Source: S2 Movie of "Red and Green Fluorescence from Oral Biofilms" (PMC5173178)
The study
The authors inoculate microfluidic flow channels (BioFlux) with saliva from eight healthy human donors and follow the mixed oral microbes live by microscopy, recording brightfield, green and red autofluorescence under different growth media.

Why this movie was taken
It is the typical example for the red signal in the simulated gingivitis condition: artificial saliva medium with 10% fetal bovine serum, anaerobic, 37°C, flowing at 0.5 dyn/cm2. Saliva was left in the channel for 1 h to allow attachment before flow and imaging. Which donor is shown is not stated. Single panel, 20x objective: grey is brightfield; the red overlay is natural fluorescence (excitation 405/30 nm, emission 630/75 nm), with no added dye described. Brightness and contrast were adjusted for display. The methods state one image every 10 min for 12 h, but the file has 121 frames, more than that gives, so the frame interval is unsure. No clock or scale bar is visible; channels are given as 75x350 µm, with the image height matching the channel width.

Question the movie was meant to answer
How do the attached material and its red fluorescence change over time, if at all, and where in the field is any red signal located?

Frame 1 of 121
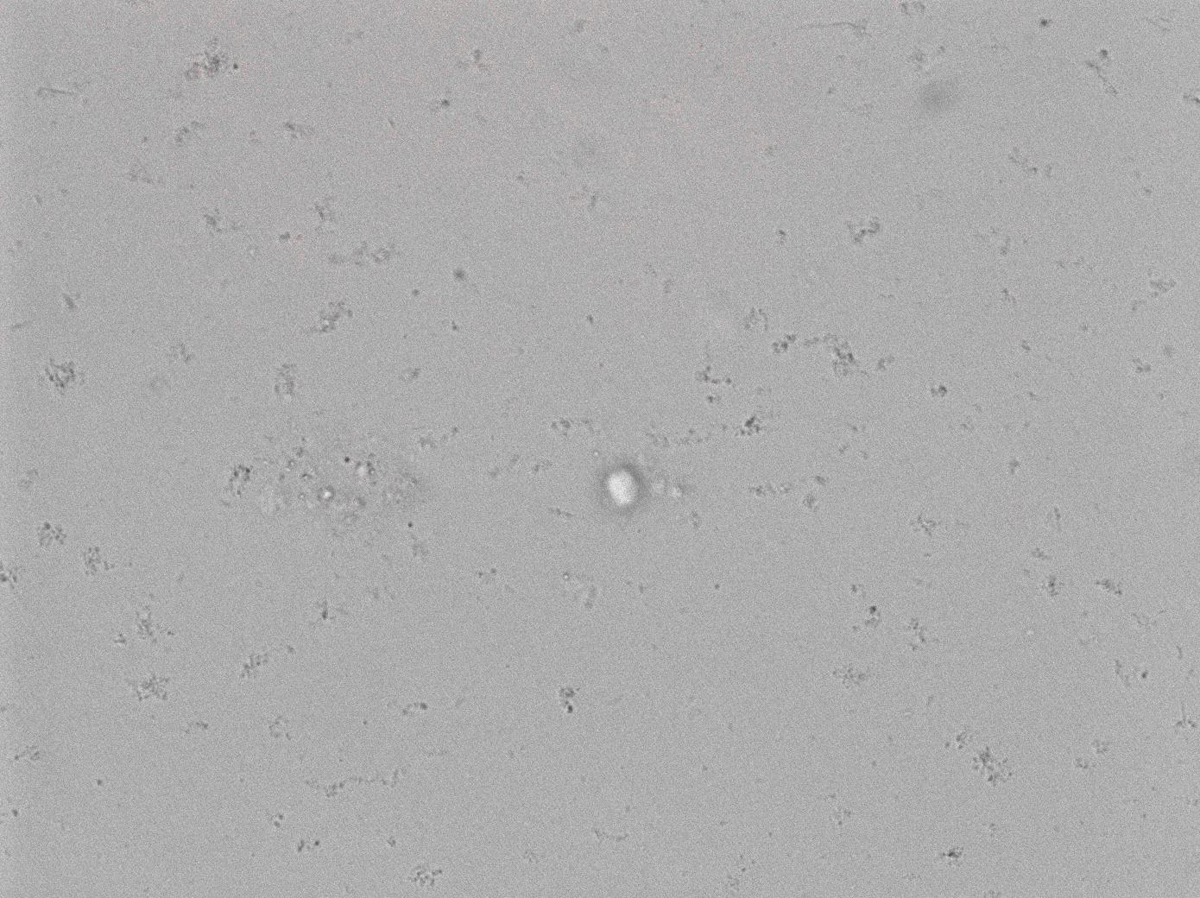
The system is a young oral biofilm seeded from human saliva, which carries a mixture of bacteria and shed host material. In such communities, early colonizers (often streptococci and *Actinomyces*) adhere to salivary protein-coated surfaces, divide into microcolonies and give later species partners to bind. Here, serum imitates the protein-rich fluid that leaks from inflamed gums, and anaerobiosis favours fermenters and proteolytic species. The experiment asks whether this community develops natural fluorescence near 630 nm. In other work, such emission is attributed mainly to porphyrins, haem-pathway intermediates that some oral bacteria accumulate, but no dye or chemical assay identifies the molecule here.

The community is now at the attachment stage. Single cells, short chain-like rows and loose granular clusters, up to roughly 15 µm across, are scattered over mostly bare surface. Some clusters probably arrived as aggregates in saliva. A faint, mottled patch about 70 µm long, studded with granules, is probably a shed squamous epithelial cell carrying bacteria; the nearby refractile body could be a host cell, debris or a bubble. No cluster carries a distinct fluorescent signal; the barely perceptible diffuse tint on one side of the field follows no cells and is likely background. Growth and viability cannot be judged yet.

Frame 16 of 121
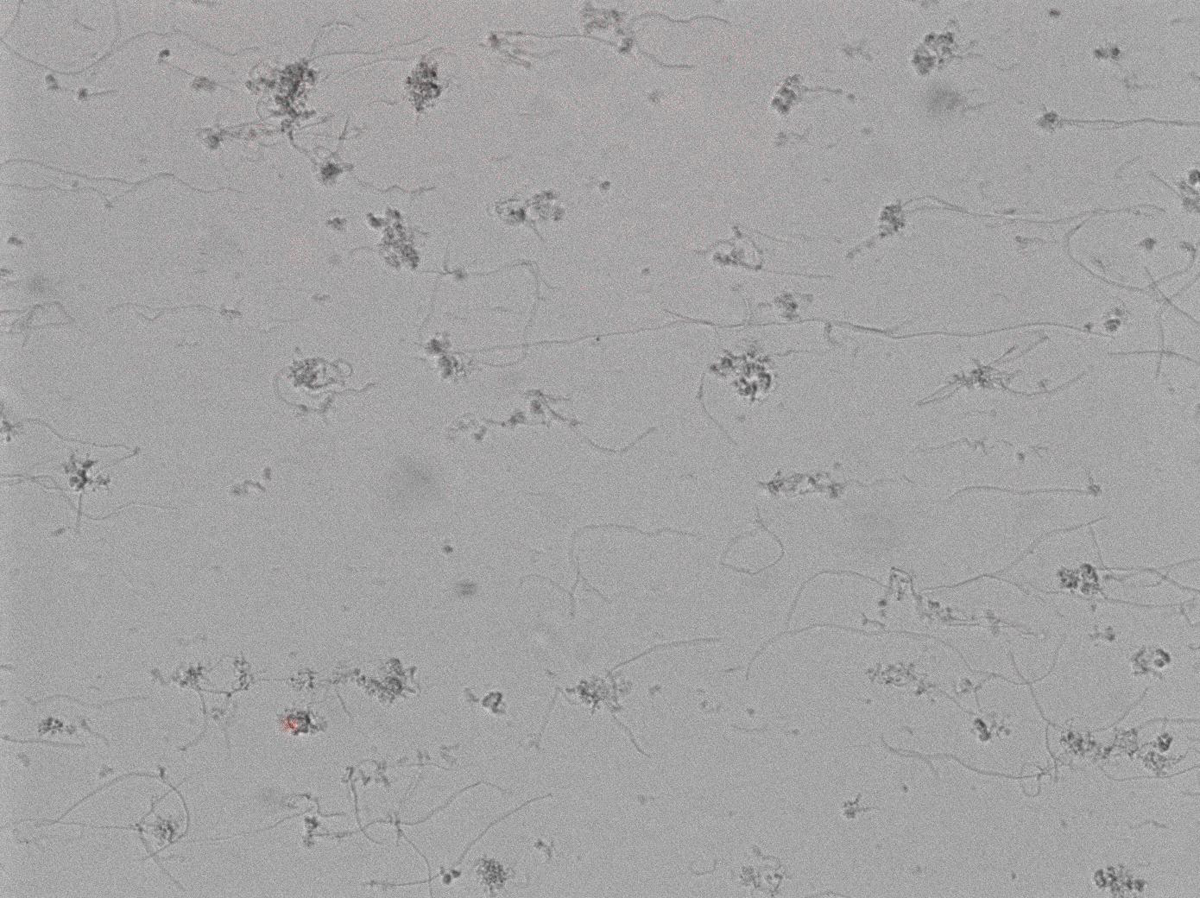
The attached community has moved from settling to growth. After flow starts, the probable epithelial cell and the refractile body wash away, showing they were weakly held, and for several frames the remaining clusters barely enlarge. They then thicken into dense microcolonies, and bacteria extend long, thin threads, sparse at first and abundant by now. The threads are streptococcal chains or filamentous rods; this magnification cannot separate them. Cells that stay joined after division would lengthen this way, and many threads lie along one axis, probably that of the flow, while others loop. The longest, over 200 µm, appeared within about three frames, so it may be several joined or captured threads.

One small compact cluster now carries a distinct 630 nm signal. Cluster and signal appeared together, with no clear precursor there, so it probably arrived already fluorescent. Its signal has not spread, and the threads and larger microcolonies show none, so growth alone does not produce this fluorescence.

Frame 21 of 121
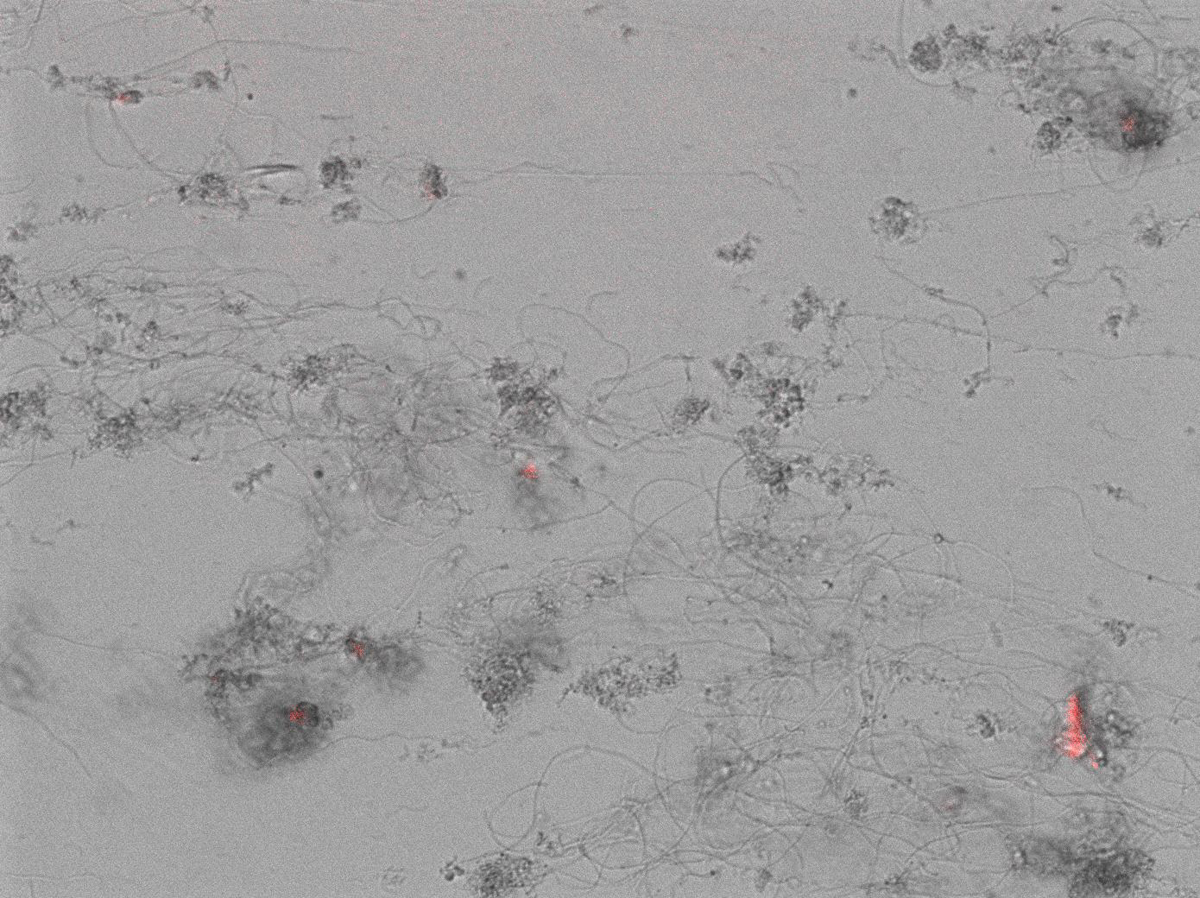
The biofilm now changes mainly by capture and rearrangement rather than steady growth. At first the threads multiply and the microcolonies thicken gradually; then, over the last two frames, a tangled mesh spans much of the lower half and large masses appear beside and over existing clusters. That is too abrupt for division alone, so threads and aggregates drifting from elsewhere have probably snagged on the attached community. The blurred masses lie outside the focal plane, so the biofilm is becoming three-dimensional. Flow also removes material: two large microcolonies shift position together and are then gone, so attachment remains reversible.

The 630 nm signal now marks several clusters but stays in small foci. The first fluorescent cluster holds its place, neither brightening nor spreading clearly. The brightest body, roughly 25 µm long, appears within one frame, consistent with arrival already fluorescent. One of the lost microcolonies gained faint signal before moving, so pigment production or capture of fluorescent particles in place remains possible. The threads stay largely dark.

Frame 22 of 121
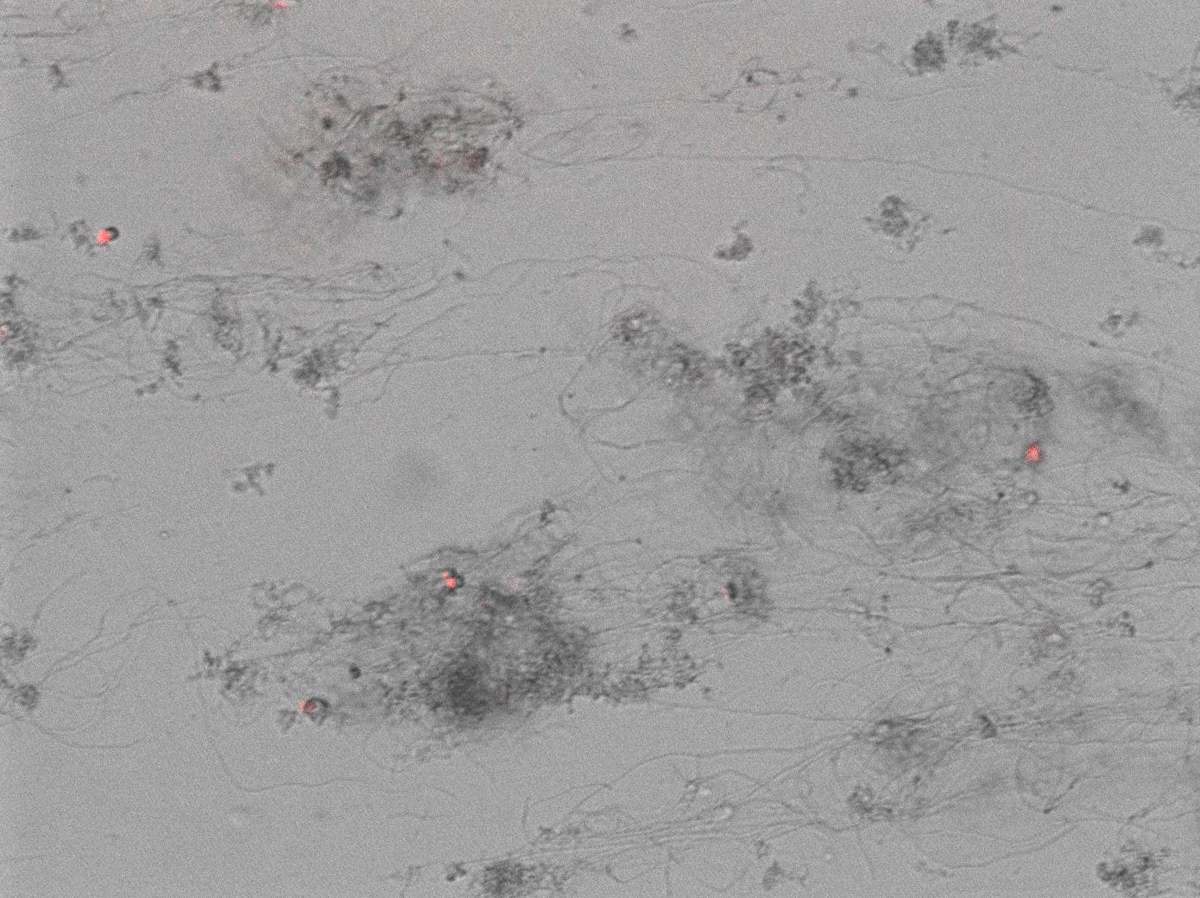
The biofilm has been extensively rebuilt within one frame: flow tore away part of the mesh, and new aggregates lodged. Several small, tightly attached clusters stay exactly in place, so the field has not moved. Between them, the tangled mesh near the middle and some denser microcolonies have gone, leaving bare surface. A mass over 100 µm wide now merges with clusters at the lower left, and another lies among the upper clusters. Drag probably pulls on the threads until weak attachments fail, while anchored clusters snag passing material.

The 630 nm signal turns over with this material. The brightest body and most earlier foci are gone or covered; one at the lower left has a plausible counterpart about 3 µm away. New foci appear already bright, favouring import over pigment build-up in place. Several lie beside a dark, rounded body a few micrometres wide, always offset the same way, so that body is probably the source, imaged slightly out of register. The threads remain dark.

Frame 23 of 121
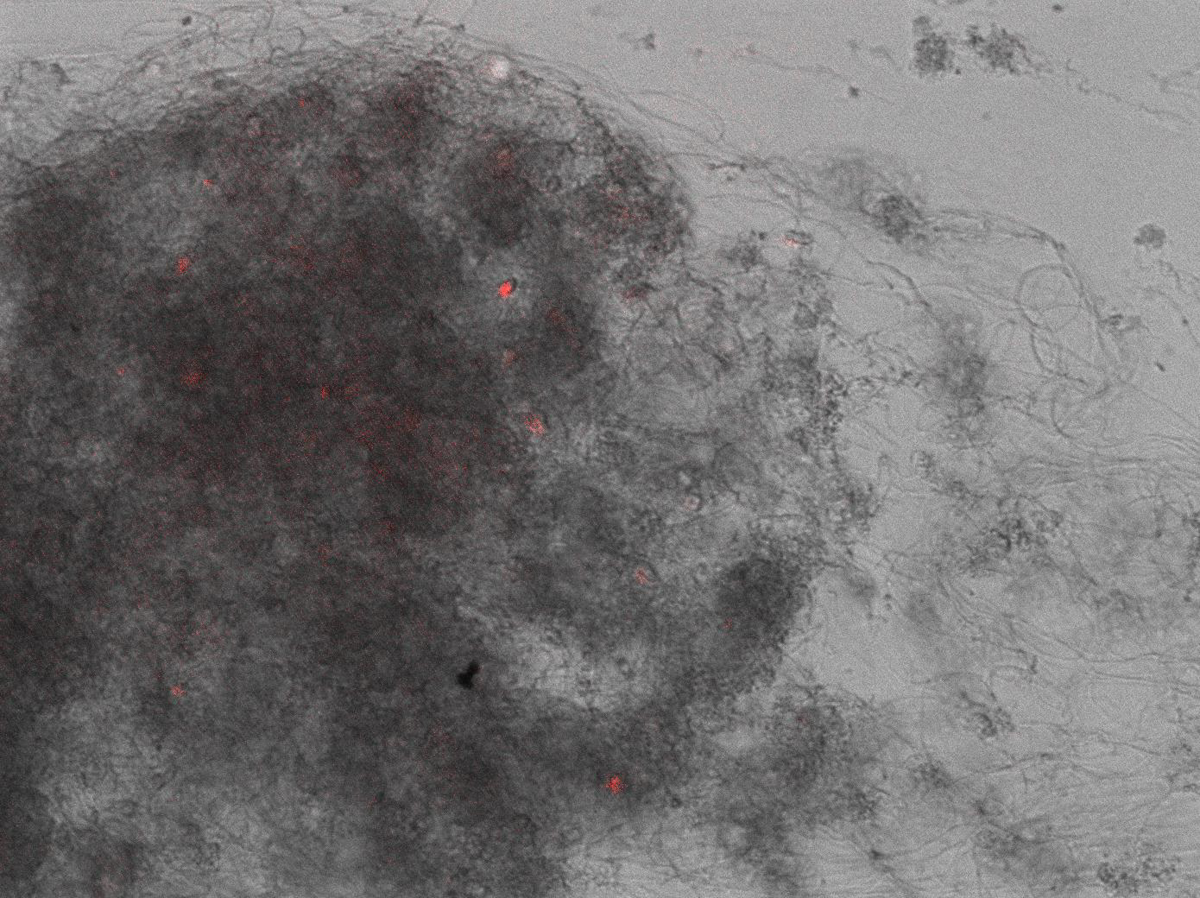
A large piece of biofilm, probably torn loose upstream, has lodged on the attached community. The dense mat now covers over half the field and nearly the full channel width, where the previous frame had mostly bare surface. Even fast-dividing bacteria could not fill that space in one interval. The isolated clusters along the far upper side keep their positions, so the field has not moved. The mat's thready fringe resembles the local mesh, suggesting a similar community, and its uneven darkness suggests varying thickness. Whether the clusters beneath it were buried or swept away cannot be seen, nor whether it will stay.

The mat carries many small 630 nm foci, arriving with it already fluorescent; the brightest again sits beside a dark body with the same offset. Faint, grainy signal also follows its thick regions, perhaps weak emission summed through depth, though display noise on dark material could contribute. Red signal has therefore spread mainly by import. The peripheral threads remain largely dark.

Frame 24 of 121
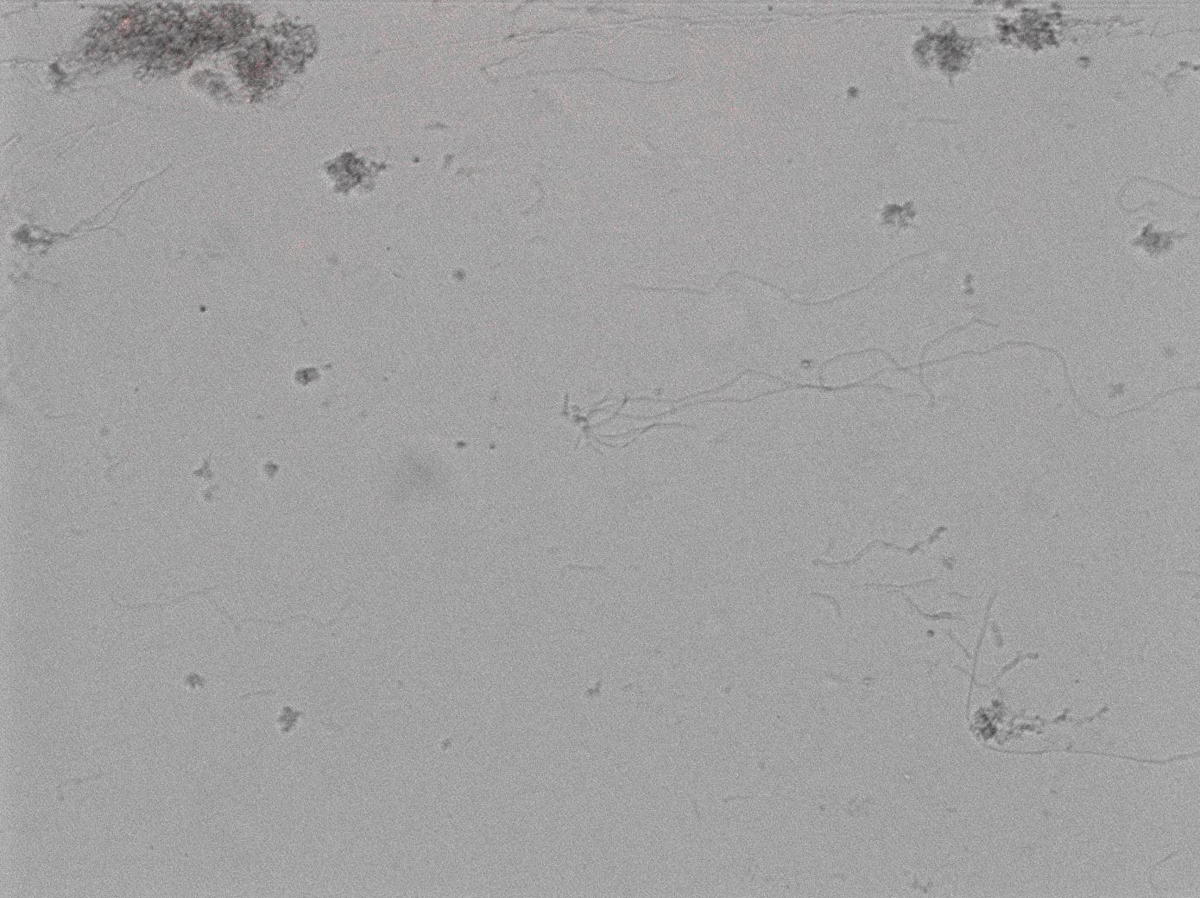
The biofilm has sloughed: flow has stripped away the great mat and most of the mesh within one interval, exposing nearly bare surface. The isolated microcolonies and specks outside the mat are still in place, so the field has not moved; only the pair by the upper wall has shifted or been reshaped by several micrometres. The mat was therefore held weakly, and its large bulk probably caught enough drag to break its attachments. Small clusters now visible where it lay were probably buried rather than swept away. The largest remaining aggregate, about 90 µm long, lies against the channel edge, where shear is usually lower. Surviving threads stream one way from anchored tufts, supporting flow along the channel toward the right.

The 630 nm signal left with the mat. Only faint signal remains in the edge aggregate, and the surviving small clusters and threads are dark. Imported fluorescence has not established itself here, and the signal tracks which biomass is retained.

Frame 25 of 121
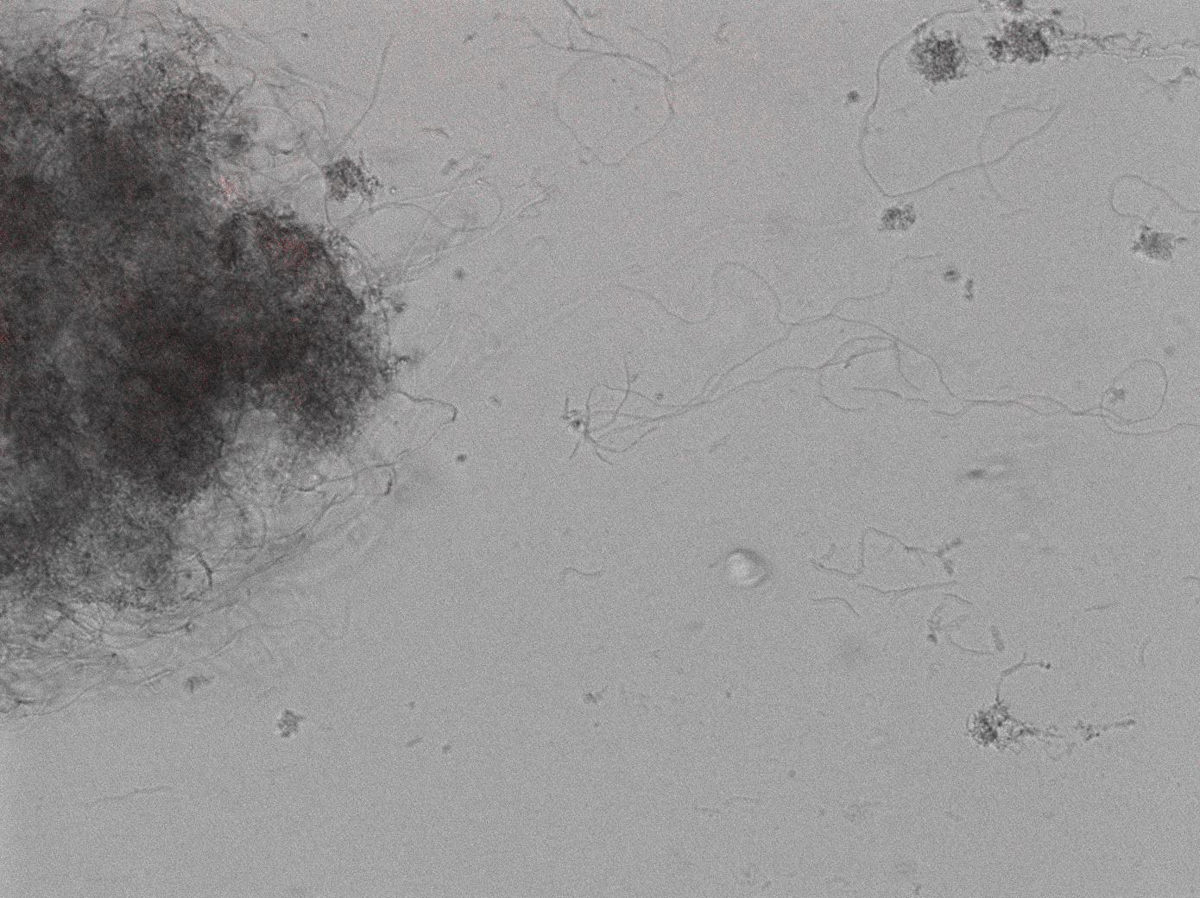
The biofilm has been recolonized by capture again: within one interval a dense mat, at least 160 µm long and nearly 280 µm across, occupies the upstream end of the field where only small clusters sat. Growth from those clusters could not build it so fast, so it was probably torn from biofilm upstream. The cluster just off its front and the anchored tuft downstream hold position, so the mat moved while the field did not. It covers several small clusters, and the edge aggregate has largely gone or been absorbed. Its outer threads reach past the settled cluster, perhaps helping it snag. Downstream threads now curl into loops rather than streaming straight; the mat may be blocking or diverting flow, though a brief fluctuation would do the same.

The 630 nm signal returned with the mat, as faint patches near its downstream edge and weak grain in thick regions. Outlying clusters and threads stay dark, again favouring import over local pigment build-up.

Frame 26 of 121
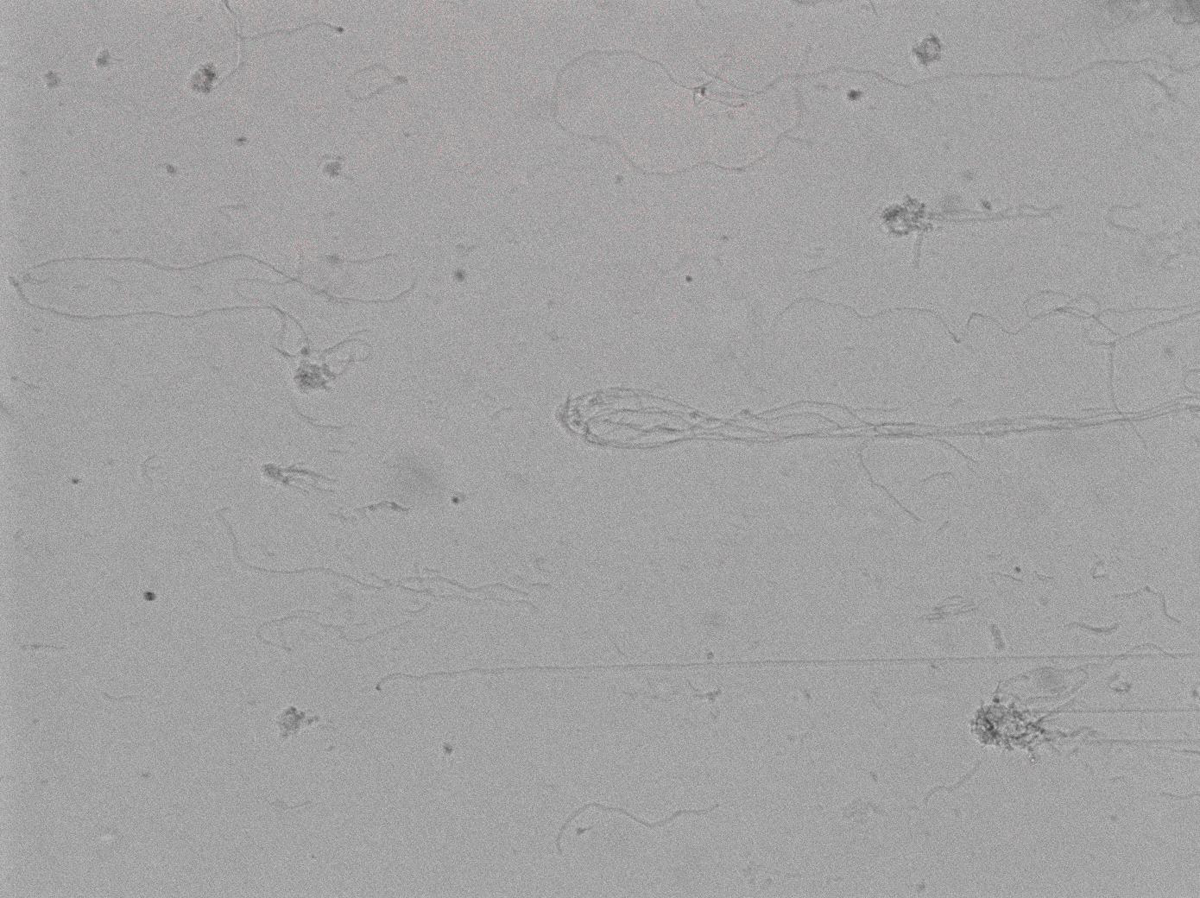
The biofilm has sloughed again: flow removed the whole upstream mat within one interval, so this capture, like the last, held only briefly. The anchored tuft and several settled clusters keep their places, so the field has not moved. Small clusters and threads now lie where the mat was; they were either buried survivors or fragments left behind. Detachment also reached older residents: the cluster at the mat's front has shrunk to a small remnant, and two downstream clusters are gone, perhaps dragged off by passing biomass.

Threads again stream along the channel. The central tuft has gathered into a rope over 240 µm long, and a hairpin trails from an upstream point, as if snagged there. Drag probably aligns and bundles them; a new straight thread about 300 µm long was probably caught or uncovered, not grown. This straightening fits the idea that the mat was diverting flow, without proving it.

The mat's 630 nm foci left with it. Only a faint haze remains, following no cells and probably background, so imported fluorescence has again failed to establish.

